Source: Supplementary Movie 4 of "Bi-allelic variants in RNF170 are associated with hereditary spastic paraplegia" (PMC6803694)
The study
The authors look for the gene variants behind an inherited disorder of walking in several families, and test what RNF170, a ubiquitin E3 ligase, does in patient fibroblasts, in SH-SY5Y neuroblastoma cells and in zebrafish embryos. In the fish they inject antisense morpholinos against rnf170 at the 1–2 cell stage.

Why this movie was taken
It is the control for a touch-evoked motility assay. The wild-type (AB × Tup LF) embryos were injected with a control morpholino directed at an intron of the human beta-globin gene. A companion movie shows embryos injected with a morpholino against the rnf170 translation start site. At 48 hours post fertilisation (hpf) the embryos are gently prodded with a blunt implement, the grey rod entering from the upper right in the first frame. Single panel, transmitted light, no fluorescent marker; dark colour is natural pigment. Frame interval and scale are not given, and no clock is printed.

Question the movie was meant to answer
How do control-injected embryos behave when they are touched at 48 hpf?

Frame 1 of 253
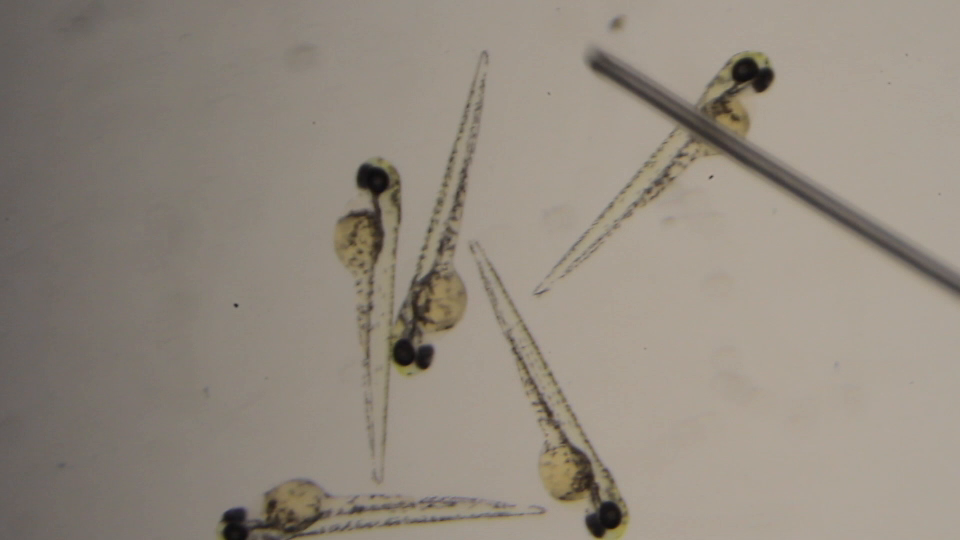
Five zebrafish embryos lie still enough to be sharp, and their touch-escape circuit appears to be at rest. They are out of their chorions, with straight trunks and tails, pigmented eyes, melanophores along the body and a large yolk that still feeds them, all fitting normal development to about 48 hpf. No tail is bent, so there is no sign of a strong one-sided muscle contraction, although a single frame cannot exclude slight movement.

From other work, touch at this age excites trigeminal neurons in the head skin or Rohon-Beard neurons in the trunk and tail. These drive hindbrain reticulospinal cells, including the Mauthner cell, and spinal interneurons. Motor neurons then contract the muscle on one side into a fast C-bend, and alternating left-right contractions carry the embryo away. Sparse spontaneous movement between stimuli is usual at 48 hpf, so resting embryos are not evidence of paralysis.

The prod will test this whole chain, from skin sensation to muscle. The control morpholino should leave rnf170 intact, so these embryos set the baseline for the knockdown. The rod crosses the trunk and yolk region of one embryo in projection, but its straight body shows no response, and the rod may simply be passing above it.

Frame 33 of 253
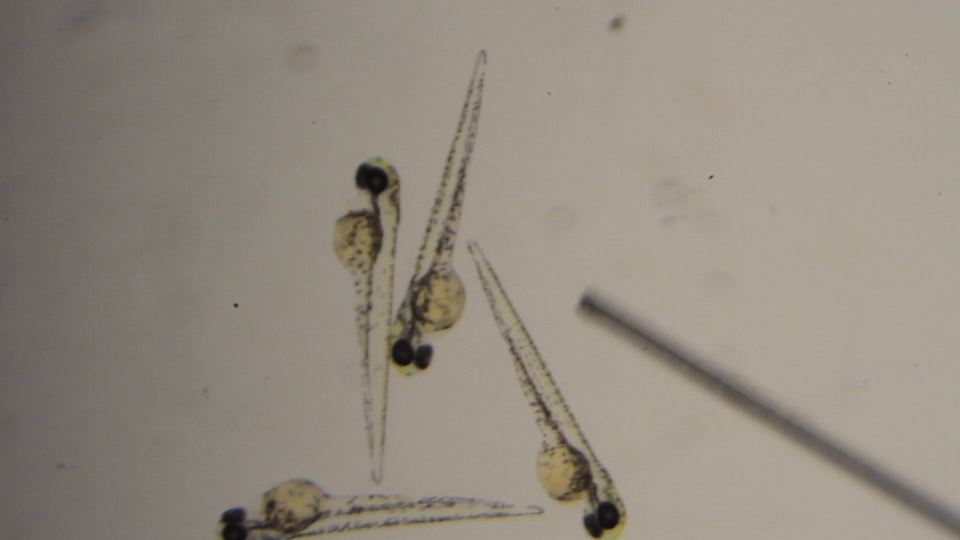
The touched embryo fires a complete escape response. The rod tip meets its trunk from the belly side just behind the yolk ball, and by frame 18 the trunk and tail blur and the body is nudged slightly away from the rod, the first sign of real contact. One frame later the fish is a faint smear, already shifted headward and toward its back, and by frame 20 it has left the field. The rod advances only about 4% of a body length meanwhile, so a passive push cannot explain the flight; the embryo must have swum. Rohon-Beard neurons at that site probably sensed the touch and recruited the motor circuit that drives the trunk muscle.

The flight turns away from the rod's side. In other work, touch drives a first bend to the opposite side (PMC4904276), but this fish lies on its side and its bend is not resolved, so a C-bend is inferred.

The embryo had stayed still while the rod crossed over it earlier, which supports the view that the rod was then above it. Its four neighbours keep their positions, so neither the rod nor the swimmer's wake visibly set them off. One control embryo thus has a working path from skin to muscle. The rod now nears a second embryo, which remains straight and still.

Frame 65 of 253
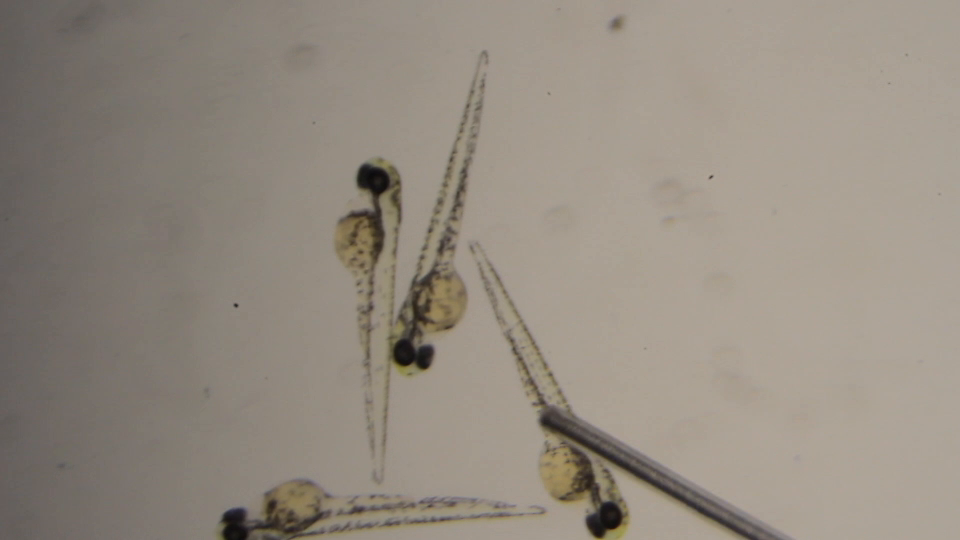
The second embryo's escape circuit has not fired: the rod crosses its trunk just behind the yolk ball, draws back slightly and crosses again, yet the embryo stays straight and in place. A full escape would have displaced it, although a twitch that returned exactly to rest could be missed.

The likeliest reason is that its skin has not been pressed hard enough. The trunk is neither visibly dented nor pushed aside, so the rod may still be above it, as it probably was with the first embryo before that one fled. A light contact that leaves Rohon-Beard neurons below threshold would look the same. In other work on younger zebrafish, a robust turn away from touch needs several of these neurons to fire together, so a weak touch may not trigger it (PMC4904276). A faulty circuit is possible, but this interval cannot show one without proof of contact.

The three other embryos also remain at rest, so the rod's movement through the water still evokes no visible response.

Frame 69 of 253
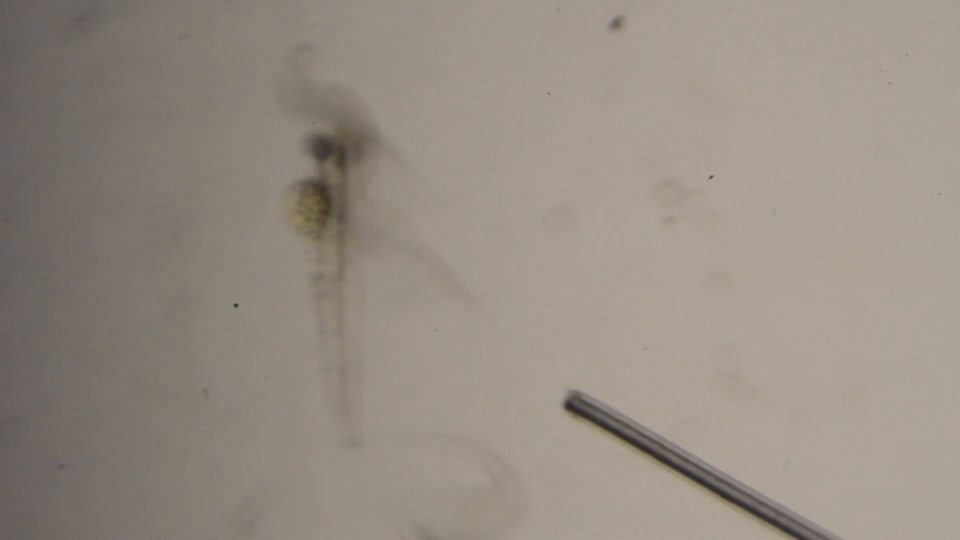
The second embryo's escape circuit now fires, and its neighbours are set in motion almost at once. It is still straight at frame 67, with the rod on its trunk. One frame later the embryos around the rod are smeared into tight curves, one nearly ring-shaped, which fits strong body bends followed by swimming, though the smears overlap too much to give each to one fish or to prove a C-bend. This rules out the faulty circuit considered earlier; the contact had probably been too weak until now.

The middle and lower embryos also blur in that frame and then leave their places, although the rod never reached them. At frame 69 one swimmer lies across the head of the upper embryo, which has been displaced about a sixth of a body length headward and toward its belly, the same way the swimmer is going. A collision is the simplest reading, and such knocks probably excited the other fish through their own touch neurons. Lateral-line sensing is less likely, because only some of its hair cells are present at 2 days in other work (PMC3855788).

Fast muscle contraction must power the swimming, since the rod draws back slightly during the burst.

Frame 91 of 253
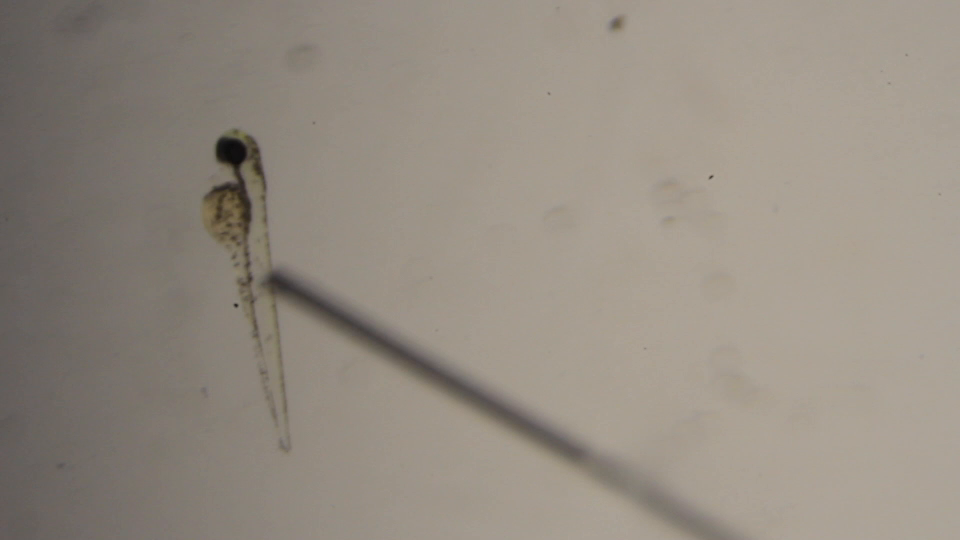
The last embryo in view has returned to rest while the other swimmers have gone. By frame 73 their blurred bodies have left the field, so the burst of movement lasted only a few frames at this spot. The remaining animal slides belly-first with its body straight, loses speed frame by frame, and has almost stopped within about five more frames. Swimming drives a fish headward, so this smoothly decaying slide was probably passive, a glide after the push from the neighbour that crossed its head, although a brief bend lost in the blur could have contributed.

It then holds still as the rod approaches, so neither the recent disturbance nor the rod's approach visibly fires its escape circuit. Sight is unlikely to help at this age: in other work the visual system is considered mature only at about 72 hpf (PMC10822043). Such quiet between stimuli is usual at 48 hpf.

The rod tip now overlaps the back of the trunk behind the yolk ball, but the skin is not dented and the rod is blurred, so contact is unproven. The absence of a bend is not yet a failed response.

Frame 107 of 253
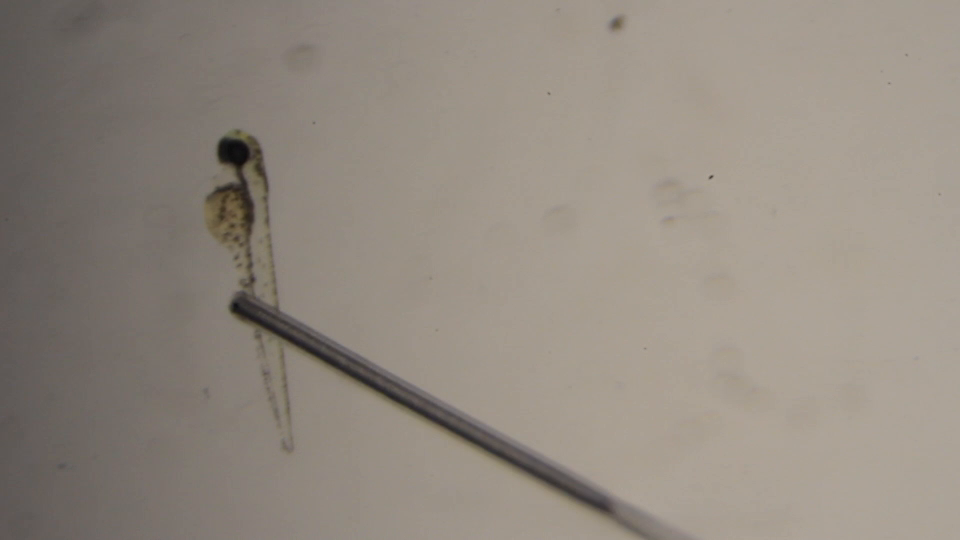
The last embryo's escape circuit stays silent while the rod sweeps over its trunk. The tip crosses from the back to the belly side behind the yolk ball, then slides slightly tailward, yet the trunk stays straight and the embryo barely shifts. No bend or swimming is seen, though a twitch that returned exactly to rest could be missed.

The rod is now sharper, so it is probably closer to the embryo's depth or moving more slowly, but the trunk is neither dented nor dragged along with it. The rod may still be just above the skin, or its stroke may be too light to bring enough Rohon-Beard neurons to threshold. The second embryo also stayed still under the rod before fleeing, which favours this reading. Brief habituation after the earlier disturbance is another possibility, since repeated stimuli can dampen escapes in other work. Without proof of firm contact, this is not a motor failure.

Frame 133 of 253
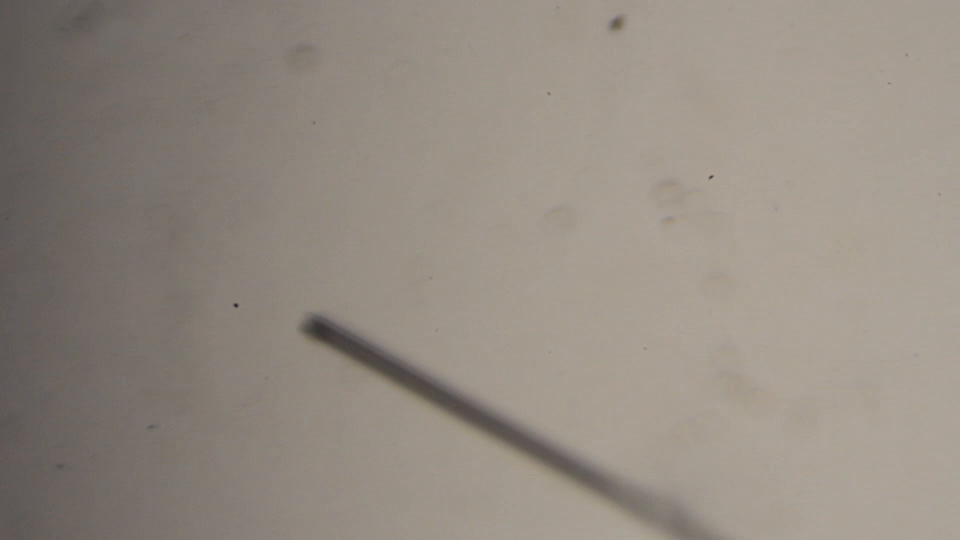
The last embryo's escape circuit now fires, after staying silent while the rod drew back across its trunk. By frame 120 the tip lies against the edge of its back, behind the yolk, and the body is still straight. At frame 122 the tail swings toward the belly side and blurs while the head and yolk stay sharp, so the first movement shows behind the rod. At frame 123 the whole body is an S-shaped smear reaching beyond the head's resting place, and by frame 124 only faint curves remain there. The fish therefore left headward, as alternating left-right contractions of the trunk muscle would drive it. The rod barely moves, so it cannot have carried the animal off. Contact at the tip probably brought Rohon-Beard neurons to threshold; whether the tail's first swing was muscle or a nudge from the rod is unclear.

This weakens the habituation idea and shows that the embryo's earlier stillness was not a motor failure. All three control embryos prodded one by one have fled after showing no visible response to earlier passes, so the circuit looks intact, and what can be seen is either stillness or a full flight. The field then stays empty, with no return.

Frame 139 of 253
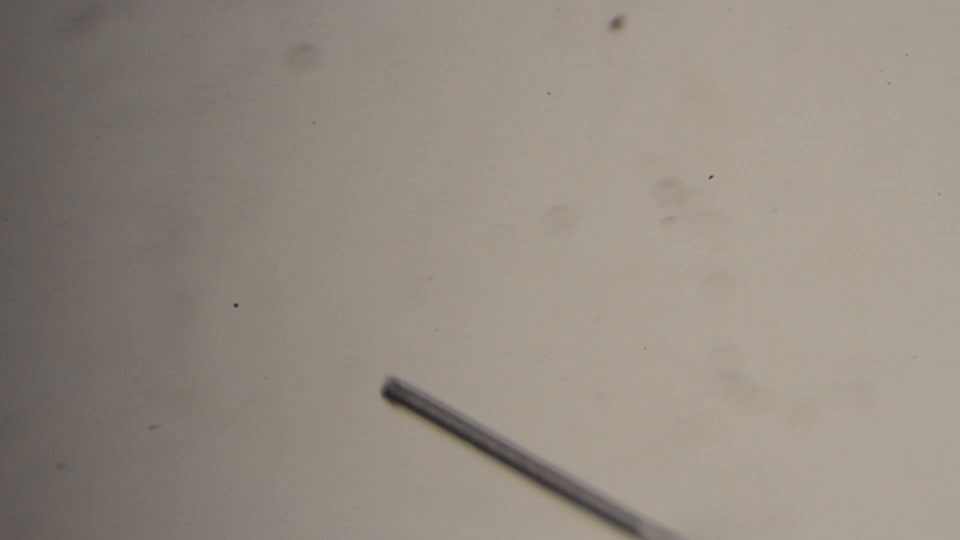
No embryo comes back into view, so there is no new behaviour to read: the rod withdraws through empty water. The lasting result is that the escapes carried every control embryo beyond the field, which needs sustained trunk-muscle output and not just a single twitch.

The fish are probably resting again somewhere outside the view. In other work, a touch at 48 hpf evokes a short swimming bout, after which the embryo stops and usually stays quiet until it is stimulated again. The continued absence fits that, but embryos still swimming elsewhere would look the same, so bout length and total distance cannot be judged here. With the animals gone, the withdrawing rod tests no sensory or motor step.

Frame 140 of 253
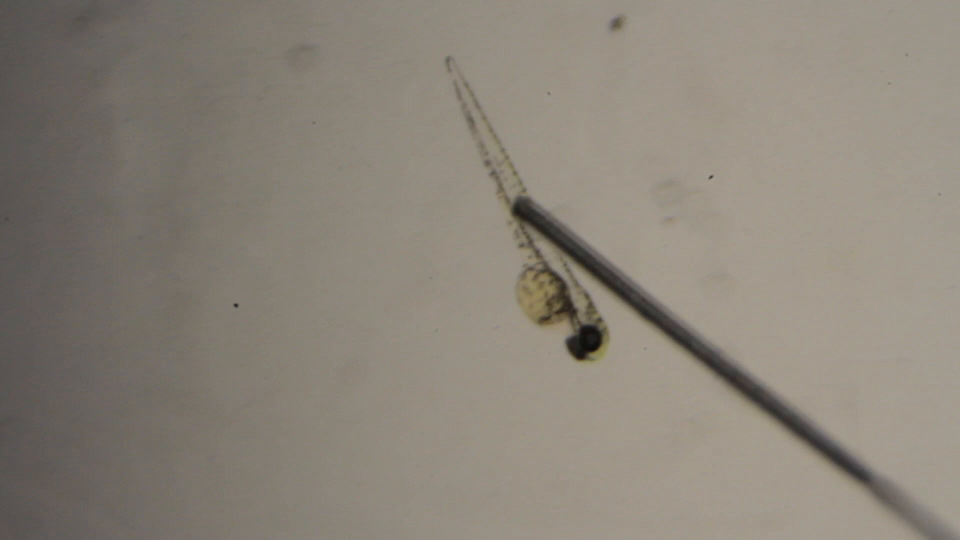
A resting embryo is now under the rod, its escape circuit not visibly firing. It probably did not swim in: within one frame it appears sharp and straight while the rod changes both position and angle, so the recording was most likely cut and a new trial begun. Its arrival therefore says nothing about swimming speed or a return after escape, and whether it is one of the earlier five or a fresh fish cannot be told.

Its straight trunk, dark eyes, melanophores and large yolk match the earlier controls, so there is no gross defect that would explain a poor response. The rod tip overlaps the trunk well behind the yolk ball, where touch should excite Rohon-Beard neurons, but the body is neither dented nor bent. The rod may be just above the skin, the touch may be too light, or the response may not have started yet; one frame cannot separate these.

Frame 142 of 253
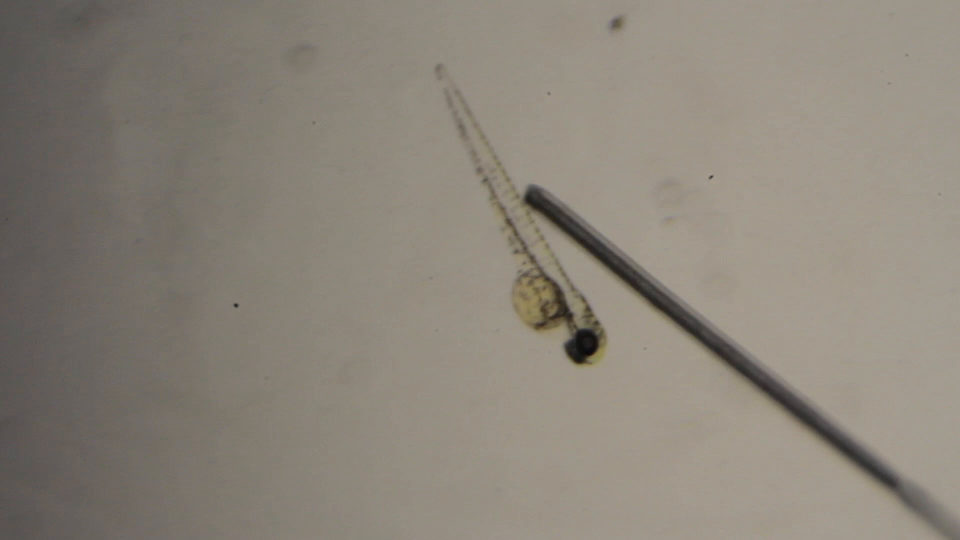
The embryo's escape circuit still shows no sign of firing, and its trunk muscle delivers no visible bend. Over two frames the rod tip draws off the trunk to the edge of the back, while the embryo edges slightly the other way, toward its belly side, its tail moving a little more than its head. The body stays straight and sharp throughout, whereas the earlier escapes emptied the field within a few frames.

This small drift is therefore probably passive. The rod may have nudged the trunk lightly, or its movement may have stirred the water around a freely resting fish. If the rod did touch it, the contact probably left too few Rohon-Beard neurons above threshold to recruit the hindbrain and spinal circuit. A weak contraction that began and relaxed between frames cannot be excluded. Since earlier controls also stayed still before fleeing, this pause is not evidence of a sensory or motor defect.

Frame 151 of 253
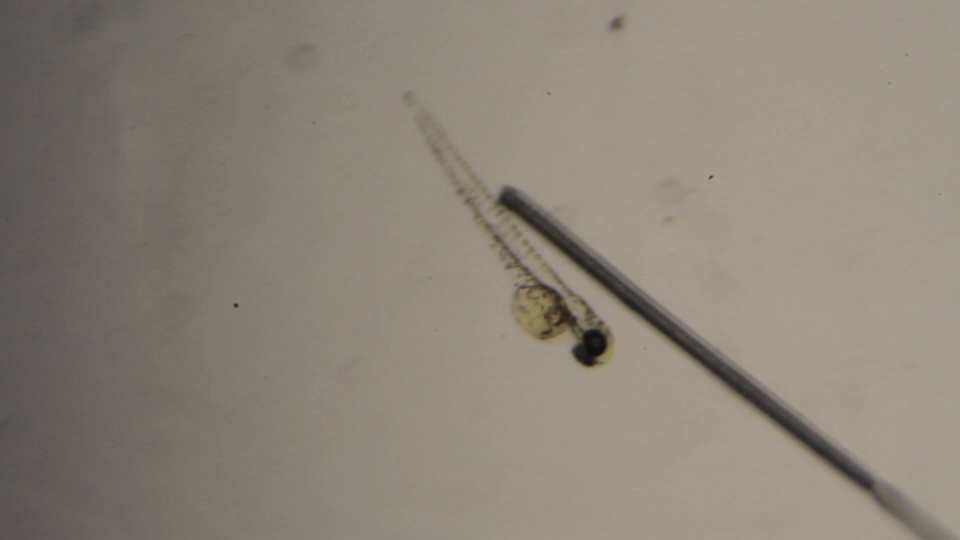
The embryo's trunk is now being pushed by the rod, the first good sign of firm contact in this trial, but no escape is visible yet. Through frame 149 the embryo only drifts slightly while the tip sits at the edge of its back. Within two more frames the tip advances toward the belly side, the tail swings the same way and the head shifts a little the other way, so the body pivots near the heavy yolk, as a lever pushed behind its pivot would.

The trunk also bows gently away from the rod. The fish lies mostly on its side, and its muscle bends it left-right, largely toward or away from the viewer, so this bow is probably passive. By the same logic, its straight outline in earlier frames was weaker evidence against a bend than I implied. The tail has also blurred, from the push or perhaps from a contraction starting. Such pressure should excite Rohon-Beard neurons, so a response may be imminent.

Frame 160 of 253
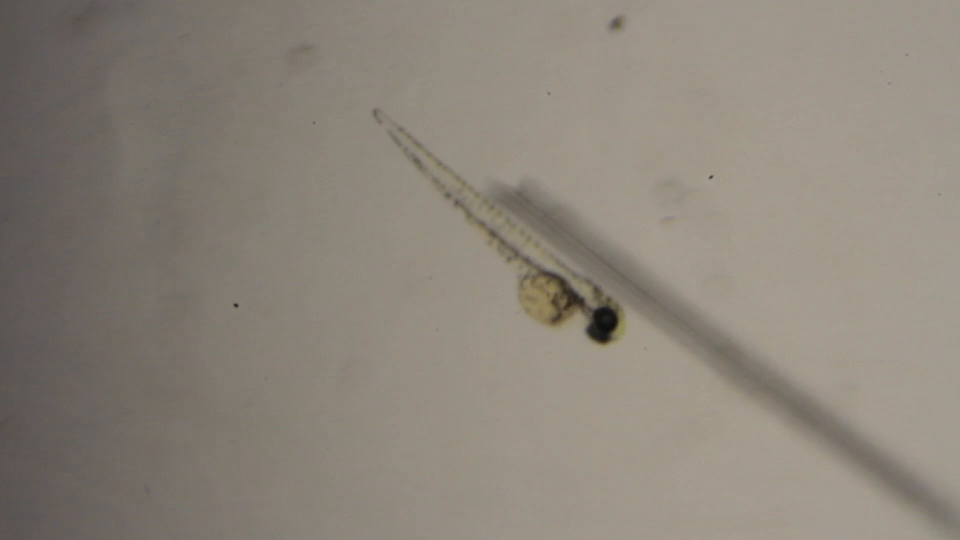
The embryo's escape circuit still does not drive a flight, even though its trunk has been pushed. The tail finishes its swing toward the belly side by about frame 154, and the head then drifts toward the rod as the rod draws back slightly. Both movements track the rod, so the body is probably being turned and dragged, not swimming. The bow straightens and the tail sharpens again, which weakens my guess that its blur was a starting contraction.

The escape I called imminent has therefore not come. This is the clearest case so far of contact without flight. The push was not slow: its tip covered up to about 7% of a body length in one frame, at least as fast as the movements just before the earlier flights, so sideways speed alone cannot explain the silence. A freely pivoting body yields to the rod, so its skin was probably dented little and too few Rohon-Beard neurons fired. Habituation or a weaker responder remains possible. At frame 160 the rod blurs, probably lifting or moving quickly, while the embryo stays sharp, so its departure evokes no swimming either.

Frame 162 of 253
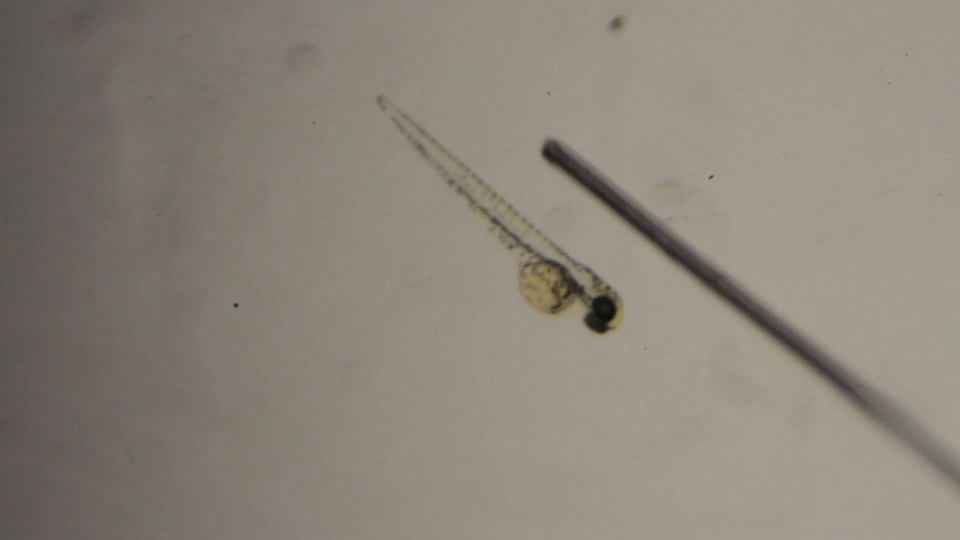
The embryo's escape circuit stays silent as the rod moves clear of its back, and the small movement that follows is probably passive. Head, yolk and tail shift together by less than a yolk's width, toward the retreating rod and slightly tailward, while the body stays straight and sharp. Swimming driven by alternating trunk contractions would send the fish headward, and an escape would normally carry it away from the threat. Water drawn along behind the rod is the simpler explanation, since a visible gap now separates the two.

Release from the rod therefore evokes no delayed flight, at least over these two frames. The lateral line, which senses water flow, is still being built: in other work only some of its hair cells are present at 2 days (PMC3855788). If it registers this current, the signal does not recruit visible swimming. The earlier push still looks ineffective, whether because the yielding body let the rod excite too few Rohon-Beard neurons or because this fish responds less readily. With the skin now free, a sharper jab would separate these better.

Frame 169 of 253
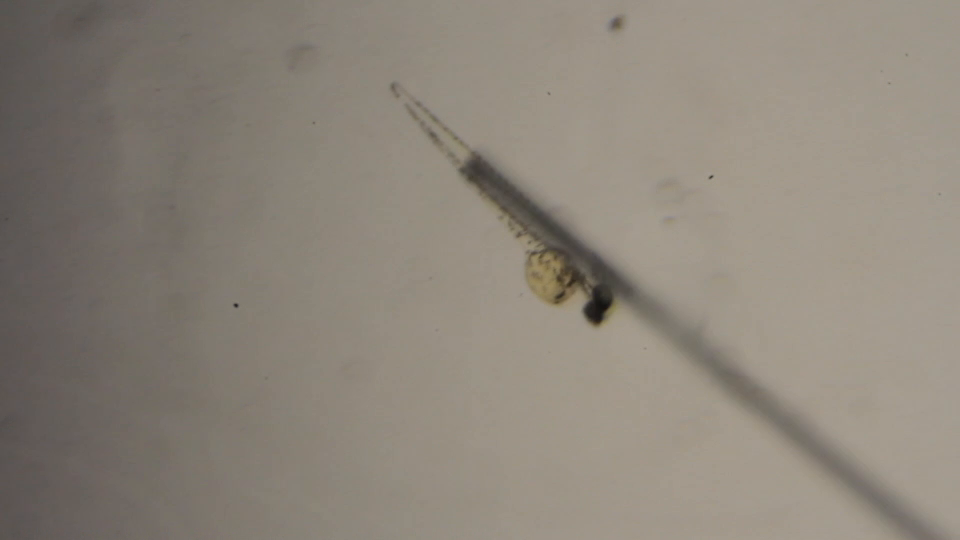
The embryo's escape circuit still does not drive a flight as the rod returns and comes to lie over its back. The fish drifts slightly toward its back side, the tail more than the head, while its visible outline stays straight and sharp. From about frame 165 the nearer eye also looks narrower, so the body has probably rolled or tilted a little. Water moved by the rod could do both to a freely resting fish; a weak contraction is possible, but there is no headward swimming.

By frame 169 the rod covers much of the trunk and the back of the head, so real contact could excite trigeminal neurons as well as Rohon-Beard neurons. The rod is blurred while the fish is sharp, however, so it probably lies above the skin, and its change of position in the last frame is too recent to judge a response. The sharper jab that would separate weak stimulation from low responsiveness has not yet been shown, and a bend beneath the rod would be partly hidden.

